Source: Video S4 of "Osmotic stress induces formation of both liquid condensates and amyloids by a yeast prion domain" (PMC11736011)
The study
The authors expose budding yeast (Saccharomyces cerevisiae) to hyperosmotic stress and use fluorescence microscopy to examine the assemblies made by the translation termination factor Sup35 and its fragments, and how these relate to its amyloid (prion) form, [PSI+].

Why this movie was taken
It belongs to a set of photobleaching (FRAP) recordings comparing assemblies in different strains. Here the cells carry the [PSI+] prion (also [PIN+] in the movie's heading and the figure; its description says [PIN-]) and overproduce Sup35NM, the prion and middle domains, fused to GFP, after 24 h with 100 µM CuSO4. No osmotic stress is mentioned for this sample. Grey level shows GFP; bright spots are Sup35NM-GFP aggregates. Single panel, confocal, 63× objective. Twenty frames were taken before a one-frame high-power point bleach and 400 after it, 0.518 s apart (about 3.6 min). The file repeats frames. Scale not given.

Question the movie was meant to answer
How does fluorescence in the bleached spot behave over time after bleaching?

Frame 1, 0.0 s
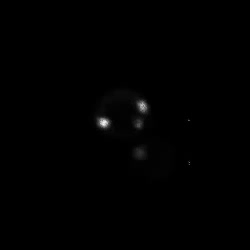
In these yeast cells, most of the visible Sup35NM-GFP is gathered into a few large aggregates, which hold about 70% of the displayed fluorescence of the main cell in this plane, while the rest is spread thinly through the cytoplasm. Sup35 normally works as the release factor eRF3, ending translation together with Sup45. Its C domain does that job, while the N domain, rich in glutamine and asparagine, can fold into self-templating amyloid, and the charged M domain helps keep the protein soluble. In [PSI+] cells, existing amyloid converts newly made protein by adding it to fibre ends, and Hsp104 cuts fibres into new seeds. Copper, presumably acting through a CUP1-type promoter, has supplied excess NM-GFP for 24 h, probably enough to build these large deposits.

Before the bleach, the main cell, its outline traced by faint cytoplasmic GFP, holds two intense aggregates near its edge on opposite sides and a dimmer one beside the upper of the two. A fainter, blurred deposit below sits in a second, touching cell, whose own cytoplasm is only just visible; it may hold less protein or lie out of focus. The dark interior of the main cell is probably a vacuole.

The bleach will test whether molecules in an aggregate exchange. Liquid-like assemblies usually refill within seconds to minutes, whereas amyloid-bound protein should stay dark. The limited soluble pool could also hold back refilling.

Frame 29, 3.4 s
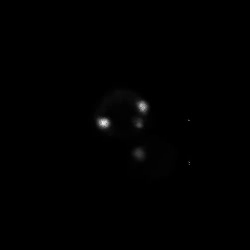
The Sup35NM-GFP aggregates are steady over these few seconds, and none shows the abrupt local loss a bleach would cause, so this still serves as the baseline. The two bright aggregates keep their places at the cell edge and nearly their full brightness, with no sign of fusing, splitting or shedding protein into the dim cytoplasm. Deposits this large should diffuse slowly in crowded cytoplasm, and the vacuole may also pin them against the cortex, but a few seconds of stillness cannot separate solid amyloid from a viscous condensate. The fine mottling inside them changes from frame to frame and is probably detector noise rather than moving fibres.

The dimmer aggregate looks slightly more concentrated in its lower part, and the blurred deposit below drifts marginally; small movements through the focal plane would explain both. Steady brightness also means that imaging itself bleaches little GFP, so a later sharp loss can be credited to the laser pulse.

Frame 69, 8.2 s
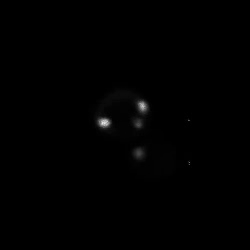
The Sup35NM-GFP aggregates are still unbleached and essentially unchanged, so the baseline now covers about 8 s, with the fluorescent protein still packed into the same deposits and the cytoplasm around them no brighter. The upper bright aggregate and its dimmer neighbour remain separate despite lying close together. Liquid droplets that touch tend to merge and round up, but these two may lie at different depths and never touch, so their separation fits solid amyloid without proving it.

The other bright aggregate, across the cell, sits very slightly further inward and looks a little flatter at the end. Its upper counterpart does not shift with it, which argues against the whole cell or stage moving. The change is tiny and appears only at the last moment, so it is probably local jostling or a slight tilt rather than directed transport or remodelling. Whether molecules exchange inside the aggregates remains untested until the bleach.

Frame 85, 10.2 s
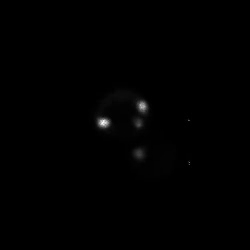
The Sup35NM-GFP aggregates remain unbleached and have neither gained nor lost a visible amount of protein, so the baseline now spans about 10 s, close to the planned 20 pre-bleach frames. The aggregate across the cell, which had sat slightly inward and looked flatter, has moved back toward the cell edge and is round again. A shift that reverses within about two seconds supports the earlier reading of passive jostling or slight tilting, and argues against directed transport or lasting remodelling. The deposit probably rocks as one body in the crowded cytoplasm, though focus changes could alter its apparent outline too.

Its centre looks marginally brighter and its upper counterpart marginally dimmer, but differences this small are within the frame-to-frame flicker and do not show protein passing between them. The cytoplasm stays dim, so little soluble NM-GFP appears available to refill a bleached aggregate.

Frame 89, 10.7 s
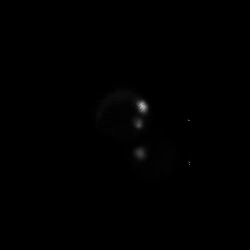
The bleach pulse has destroyed the GFP fluorescence of the bright aggregate across the cell, which went from the most intense deposit to nearly background within a single frame. Loss this abrupt, confined to one aggregate and timed to the planned pulse, fits photobleaching rather than disassembly or drift out of focus. The Sup35NM protein is presumably still there, merely dark.

The upper aggregate stays bright, and its dimmer neighbour and the lower deposit are no dimmer. Any slight brightening in those two probably reflects focus, since the cytoplasm shows no burst of released protein. The faint cytoplasmic rim persists, so some soluble NM-GFP survived.

Because essentially the whole aggregate went dark, no bright part remains to reveal internal mixing. Recovery would need fluorescent molecules to arrive from the cytoplasm or, through it, from other aggregates. None is evident yet, but a fraction of a second is too short to judge exchange.

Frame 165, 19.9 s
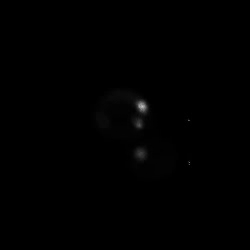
About 9 s after the bleach, the targeted Sup35NM-GFP aggregate remains almost entirely dark, but a faint return of fluorescence has begun. Averaged over its site, the signal fell to about 5% of its pre-bleach value, reaches 7 to 8% within the first 2 s, and then creeps up to nearly 10%. The first step coincides with a refresh of compressed detail near 12.4 s, so its sharpness is uncertain, but the slower climb continues after it.

The glow is still broad, follows the cell edge and has no compact core, so at this stage soluble NM-GFP diffusing back into the bleached cytoplasm probably supplies much of it. Some GFP may also be leaving a reversible dark state, and a few molecules may be joining the aggregate surface.

The unbleached upper aggregate loses only 2 to 3% of its brightness, and its dimmer neighbour stays separate. Most of the bleached protein has not been replaced, which fits tightly held, amyloid-like material, although the limited soluble pool would also slow refilling, and minutes of recovery remain to be seen.

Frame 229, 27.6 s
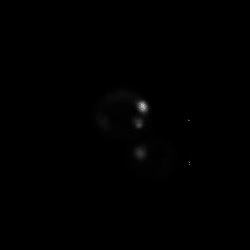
About 17 s after the bleach, the targeted Sup35NM-GFP aggregate is slowly regaining a little fluorescence, though most of its signal is still missing. The glow at its site has risen from nearly 10% to about 11% of the pre-bleach value, and its centre is now clearly brighter than the cytoplasm around it. A signal concentrating where the aggregate sat suggests that some fluorescent NM-GFP is joining or surrounding the deposit, beyond simply refilling the nearby cytoplasm. A small exchanging fraction beside a large immobile one would explain this. In other work, amyloid-bound protein leaves mainly from fibre ends or when Hsp104 cuts and extracts it, so slow turnover is expected.

The upper aggregate and its dimmer neighbour keep their brightness within flicker, so neither visibly gives up protein in this interval. The deposit in the second cell brightens slightly until about 24 s and then fades back, while the aggregates in the main cell do not. A small focus change or rocking of that deposit is a likelier cause than loss of protein.

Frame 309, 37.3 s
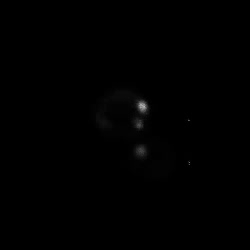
About 27 s after the bleach, the targeted Sup35NM-GFP aggregate continues its weak, slow recovery, from about 11% to nearly 13% of its pre-bleach fluorescence. The glow still tails along the cell edge, but its brightest part lies where the aggregate sat and is about twice as bright as the rest of the cytoplasmic rim. It therefore probably combines soluble NM-GFP with some fluorescent protein at the aggregate itself, though its outline is near the limit of compression. Many liquid-like condensates would have refilled much further by now, so most of this protein is probably locked in place, with the limited soluble pool as a remaining caveat.

The deposit in the second cell drifts a small fraction of its width toward the bleached cell, mostly in the last 3 s, while the upper aggregate and its dimmer neighbour stay put. That argues against stage movement and fits passive motion of the deposit inside its own cell. It also looks slightly brighter and better defined than at 27.6 s, as a small focus change would produce.

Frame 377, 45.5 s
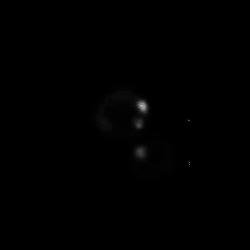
About 35 s after the bleach, the weak return at the targeted Sup35NM-GFP aggregate pauses: its site stays near 13% of the pre-bleach fluorescence through these 8 s. A small, roughly central core stands out from a broader tail that merges with the cytoplasmic rim of the cell. Soluble NM-GFP can account for the tail, while the core, more than twice as bright as the rim, suggests some fluorescent protein at the aggregate itself. Most of the bleached protein is still unreplaced, probably because it is held as amyloid, while the limited soluble pool still restricts how firmly that can be said.

The upper aggregate and its dimmer neighbour keep their positions and remain distinct, with brightness changes no larger than flicker, so neither visibly supplies protein to the dark one. The deposit in the second cell brightens near 39 s, dims and brightens again, and finally slips slightly back away from the bleached cell, undoing much of its earlier drift. This reversal favours passive jostling over directed transport.

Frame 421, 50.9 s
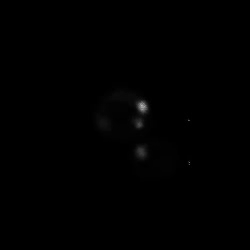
About 40 s after the bleach, the targeted Sup35NM-GFP aggregate has regained a little more, reaching about 14% of its pre-bleach fluorescence. The glow at its site now looks rounder and more distinct from the dim cytoplasmic rim, so part of it probably comes from the aggregate itself, perhaps from molecules added at exposed fibre ends. The rise appears largely in a single step near 50 s, when fine detail across the image is also refreshed, so its timing is unreliable; compression may have revealed a gain that had built up more gradually. Most of the protein still has not exchanged.

The upper aggregate and its dimmer neighbour keep their places and their brightness within flicker. The deposit in the second cell moves only slightly, but after staying bright it dims by roughly a tenth from about 50.5 s. Because it lies in another cell and the main cell's aggregates do not dim with it, a focus change is likelier than loss of protein.

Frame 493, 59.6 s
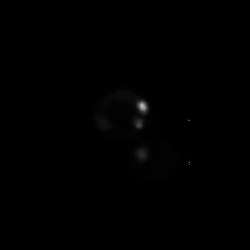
About 49 s after the bleach, the targeted Sup35NM-GFP aggregate holds the small amount of fluorescence it has regained, about 14% of the pre-bleach value, without a further gain over these 9 s. The glow keeps a bright centre where the aggregate sat and a fainter tail continuous with the cytoplasmic rim. Since the signal near 51 s has persisted, it was not just a passing effect of compression. A mixture of soluble NM-GFP and some fluorescent protein at the aggregate remains the likeliest source.

The deposit in the second cell holds its place until about 55 s, then slides away from the bleached cell by roughly a fifth of its width while becoming dimmer and more diffuse. The upper aggregate and its dimmer neighbour stay put and keep their brightness within flicker, so stage drift or general imaging bleaching is unlikely to explain this. The deposit is probably tilting or moving out of the focal plane as it jostles in its cytoplasm. Dissolution is less likely, as no brightening surrounds it.

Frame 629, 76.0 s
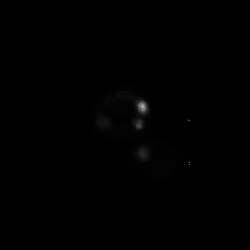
About 65 s after the bleach, the targeted Sup35NM-GFP aggregate is still mostly dark but has crept up from about 14% to nearly 16% of its pre-bleach fluorescence. The gain is too slow to notice from one moment to the next, so exchange continues weakly instead of having stopped. The cytoplasmic arc far from the bleach becomes slightly dimmer at the same time, as it might if the aggregate were capturing soluble NM-GFP, though imaging bleaching would do this too. A large immobile fraction with slow addition fits amyloid.

The dimmer aggregate beside the unbleached upper one keeps a compact lower part and a more diffuse upper part, an unevenness already hinted at 3.4 s. A freely mixing droplet would probably have evened out and rounded up, so this supports a solid-like deposit, unless two aggregates overlap at different depths. The upper aggregate is steady within flicker. The deposit in the second cell only wavers around its new position and stays diffuse rather than continuing to fade, which favours jostling or a focus shift over dissolution.

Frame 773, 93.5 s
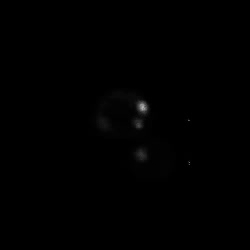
About 83 s after the bleach, the targeted Sup35NM-GFP aggregate remains mostly dark, and its slow recovery is weakening: its site gains less than one percentage point over these 17 s and stands at about 16% of the pre-bleach value. The faint cytoplasmic rim persists. In other yeast cells, freely soluble NM-GFP spread into a bleached half of the cell within 6 s (PMC10526957), so the aggregate has probably been exposed to fluorescent NM-GFP throughout this time while capturing only a little. New synthesis should help little over this period, since GFP generally needs minutes or longer to become fluorescent.

The upper aggregate is steady within flicker. Its dimmer neighbour briefly looks more even near 82 s, then shows the compact lower part again, which suggests noise or focus rather than internal mixing. The deposit in the second cell brightens by almost a tenth and shifts slightly toward the main cell, regaining some of what it lost near 60 s. That reversal supports rocking or a focus change over dissolution.

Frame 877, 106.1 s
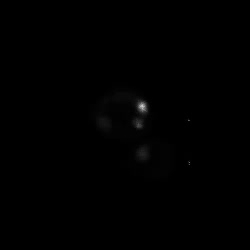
About 95 s after the bleach, the targeted Sup35NM-GFP aggregate changes little, staying near 16% of its pre-bleach fluorescence. Its glow stretches along the cell edge between about 100 and 104 s, then looks blockier and more even at the end, an outline change within what compression produces. The earlier slow rise has therefore almost levelled off. Most of the protein still appears locked in place, with exchange limited to a small accessible fraction, to fibre ends, or by the soluble pool.

The dimmer neighbour keeps its compact lower part and diffuse upper part, which weakens the case for a freely mixing droplet, and the upper aggregate is steady within flicker. The deposit in the second cell changes most: it brightens by roughly a tenth near 98 to 99 s, fades back, and from about 104 s shifts away from the bleached aggregate's side while becoming clearly dimmer and broader. Brightening followed by dimming within seconds, with movement, points to rocking or a focus change rather than loss of protein.

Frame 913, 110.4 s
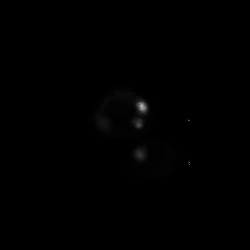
About 100 s after the bleach, the targeted Sup35NM-GFP aggregate shows no further recovery over these 4 s and stays near 16% of its pre-bleach fluorescence, so most of its protein remains unexchanged. Its glow is smoother than at 106.1 s and again tapers into the faint cytoplasmic rim, with a clearly brighter centre where the aggregate lies. The rim shows that some soluble NM-GFP is still present, though perhaps too little to refill so large a deposit.

The deposit in the second cell becomes brighter and more compact over the first 2 s, then slides by up to a fifth of its width toward the bleached aggregate's side of the cell. This rebound supports a focus change or compression, not protein loss, as the cause of its fainter look at 106.1 s. The upper aggregate and its dimmer neighbour do not shift with it, so it is probably jostling or rocking as one body in the cytoplasm. The neighbour keeps its compact lower part.

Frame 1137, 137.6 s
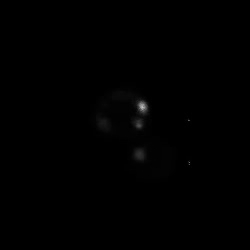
About 127 s after the bleach, the targeted Sup35NM-GFP aggregate is still mostly dark, with most of its protein unexchanged after more than two minutes. Its glow rises and falls but gains slightly overall, to about 17% of the pre-bleach value, and its centre is now roughly a tenth brighter than at 110.4 s. Imaging bleaching hides only a little of the return, because the upper aggregate in the same cell keeps over 90% of its starting brightness under the same illumination. The pattern fits amyloid-like material with few exchangeable molecules, with limited soluble NM-GFP still a possible brake on refilling.

The dimmer neighbour keeps its compact lower part and diffuse upper part, so it shows no sign of evening out like a freely mixing droplet. The deposit in the second cell brightens by more than a tenth near 125 s, dims near 133 s and then rebounds, while wavering around nearly the same place. Such motion without net travel suggests that it is caged in crowded cytoplasm or held by nearby structures, although focus changes may contribute.

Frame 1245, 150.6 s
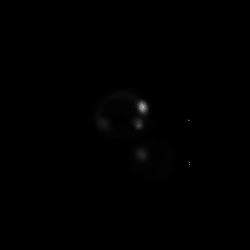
About 140 s after the bleach, the targeted Sup35NM-GFP aggregate gains nothing further and stays at about 17% of its pre-bleach fluorescence. Its glow, brightest where the aggregate lies, only shifts in outline beside the faint cytoplasmic rim, so most of the bleached molecules remain unexchanged, within the limits set by the soluble pool.

The deposit in the second cell moves most: from about 142 s it slides away from the bleached aggregate's side by up to a fifth of its width, and it loses about a fifth of its brightness and becomes more diffuse, mainly after 146 s. The same pairing of movement and dimming occurred near 55–60 s, and a shift the opposite way near 110 s followed brightening. This link suggests that the deposit rocks or tilts as one body, with depth changing along with position, rather than losing protein. Gradual dissolution is not excluded, but no surrounding brightening supports it. The upper aggregate is steady within flicker, arguing against general imaging bleaching as the cause, and its dimmer neighbour keeps its uneven structure.

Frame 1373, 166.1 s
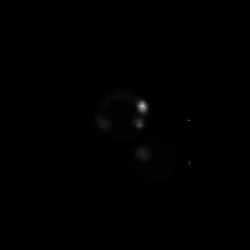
About 155 s after the bleach, the targeted Sup35NM-GFP aggregate drifts up very slightly, to about 18% of its pre-bleach fluorescence, a change barely larger than its flicker. Its glow has a rounded bright centre and still tapers into the faint cytoplasmic rim. Most of its bleached molecules remain unreplaced, which still fits amyloid-like material with very slow turnover, within the limit set by the soluble pool.

The deposit in the second cell fades further: it dips near 153 s, partly rebounds by 157 s, then dims again and ends fainter and broader than at 150.6 s, having moved a little farther from the bleached aggregate's side. Dimming, spreading and movement in this direction have gone together before, so tilting or drifting out of focus remains the better explanation, although some loss of protein cannot be excluded here. The upper aggregate stays bright within flicker, and its dimmer neighbour remains separate and keeps its compact lower part, so neither shows visible loss or internal mixing.

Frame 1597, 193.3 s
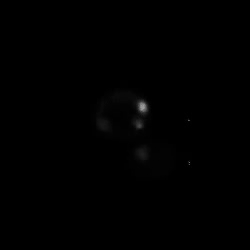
About 183 s after the bleach, the targeted Sup35NM-GFP aggregate shows no clear further recovery and stays at 17 to 18% of its pre-bleach fluorescence, so most of its protein remains unexchanged after three minutes. Its glow is a broad patch about four times as bright as the cytoplasmic arc on the far side of the cell. Soluble NM-GFP alone therefore does not explain it; molecules added to exposed fibre ends or loosely held around the deposit may contribute. GFP that merely escaped the pulse would not have brightened slowly afterwards. The patch is slightly fainter than the second cell's deposit and far below the upper aggregate.

The upper aggregate stays bright within flicker, and its dimmer neighbour still has not merged with it or evened out internally, which continues to favour solid deposits. The deposit in the second cell keeps fading until about 182 s, to roughly two thirds of its starting brightness, then recovers slightly and stays faint and broad. A deposit lying out of focus would look like this, but slow loss of protein is not excluded here.

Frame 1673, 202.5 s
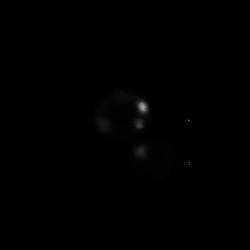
About 192 s after the bleach, the targeted Sup35NM-GFP aggregate shows no clear gain in these 9 s. Its patch remains well above the cytoplasmic rim and only shifts in outline, so the slow recovery seen earlier has essentially levelled off, with most of the protein still unreplaced.

The deposit in the second cell changes most. It stays faint until about 198 s, then becomes brighter and more compact, and moves by roughly a fifth of its width toward the bleached cell. This repeats the earlier link between movement in this direction and brightening, while movement away came with dimming. Regaining brightness within seconds is hard to reconcile with progressive dissolution and favours an intact deposit rocking into better focus, although an image-wide refresh of compressed detail near 199 s may sharpen the onset. The upper aggregate and its dimmer neighbour hold their places, so a shift of the whole field is unlikely. The neighbour's brief grainy, more even look at that moment is not internal mixing, because its compact lower part is visible again afterwards.

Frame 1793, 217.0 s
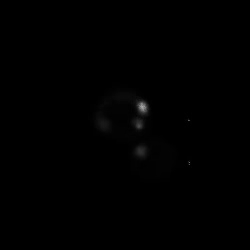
At about 206 s after the bleach, close to the planned end of the recording, the targeted Sup35NM-GFP aggregate stands at about 18% of its pre-bleach fluorescence, up from about 5% just after the pulse. Its centre is about four times as bright as the cytoplasmic arc, yet only about a tenth of its own former intensity, when it was the brightest deposit. The movie's answer is therefore a small early return, a weak rise over the next two minutes, and then a nearly flat phase, with most of the fluorescence never returning.

Most NM-GFP is probably held in stable amyloid contacts, with only slow addition at fibre ends or slow Hsp104-driven turnover. Because the whole aggregate was bleached and soluble NM-GFP is limited, limited supply could also slow refilling, so this trace alone does not prove amyloid structure.

The upper aggregate and its dimmer neighbour remain separate, and the neighbour's compact lower part persists after brief grainy moments. The deposit in the second cell edges a little farther toward the main cell and stays bright, which further weakens dissolution as an explanation for its earlier dips.

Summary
In this [PSI+] cell, overproduced Sup35NM-GFP is packed mostly into a few large deposits, which hold about 70% of the displayed fluorescence in the plane. In other work, prion amyloid grows by adding soluble protein at fibre ends, while Hsp104 cuts fibres into new seeds.

For about 10 s the aggregates were steady. The bleach pulse then darkened the brightest one, shown at 10.7 s, to about 5% of its former signal. A faint glow returned within about 2 s (7 to 8%) and kept rising slowly: nearly 10% at 19.9 s, 14% at 59.6 s, 17% at 137.6 s and 18% at the end. Even so, most of the lost fluorescence never returned.

The unbleached upper aggregate lost about a tenth of its brightness over the movie and never fused with its dimmer neighbour. The lower deposit, in a second, touching cell, shifted and dimmed to about two thirds of its starting brightness near 182 s, then rebounded. Most NM-GFP therefore probably sits in stable, amyloid-like contacts.

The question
Fluorescence in the bleached aggregate falls almost to background and recovers only slightly. A rise within a few seconds is followed by a weak one with a time constant of about 40 to 60 s, then near-flatness after about two minutes. The site ends at 18% of its pre-bleach signal, or about 20% after allowing for imaging bleaching. Its centre regains only about a tenth. Compare 0.0 s (before), 10.7 s (bleach), 19.9, 59.6, 137.6 and 217.0 s. In the companion recording of osmotic-stress droplets of the same protein in [psi-] cells (Video S3), a bleached droplet's site goes from about 15% to nearly 70% in the same time.

The movie clearly shows that most fluorescence does not return within 3.4 min. The exact percentages are less certain, because the glow is near the limit of compression and includes some cytoplasmic NM-GFP. It does not prove amyloid. The whole aggregate was bleached, and the diffuse GFP in this plane adds up to only about half of what the deposit held, so supply could limit full refilling. Poor recovery is also not unique to amyloid: full-length Sup35 condensates in energy-starved yeast showed no recovery either (PMC10526957).

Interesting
1. The returning glow is centred where the aggregate was but is broader, and it becomes more compact with time. After the bleach the main cell's total fluorescence in this plane stays constant within about 1%, while the bleached site gains and the cytoplasm and upper aggregate lose. That fits slow redistribution of NM-GFP onto the deposit, but imaging bleaching of the other aggregates is not excluded, and reversible dark states of GFP could contribute to the first seconds (PMC4169462) (moderate confidence in the rise, low in its source). Bleaching half an aggregate, bleaching fixed cells, and inhibiting Hsp104 with guanidine would separate these.

2. The dimmer neighbour keeps a compact lower part and a diffuse upper part throughout. This could be a solid deposit with lasting internal differences, or two deposits overlapping in depth (moderate confidence in the pattern, low in its cause). Z-stacks or electron tomography would tell.

3. The second cell's deposit shifts repeatedly by up to about half its width over the movie while the upper aggregate barely moves, and it dims and broadens when it moves away from the bleached aggregate's side. It may rock in and out of focus in crowded cytoplasm while the upper one is held by the cortex or vacuole (moderate confidence for movement, low for tethering). Three-dimensional tracking with vacuole and cell-edge markers, with and without actin disruption, could test this.

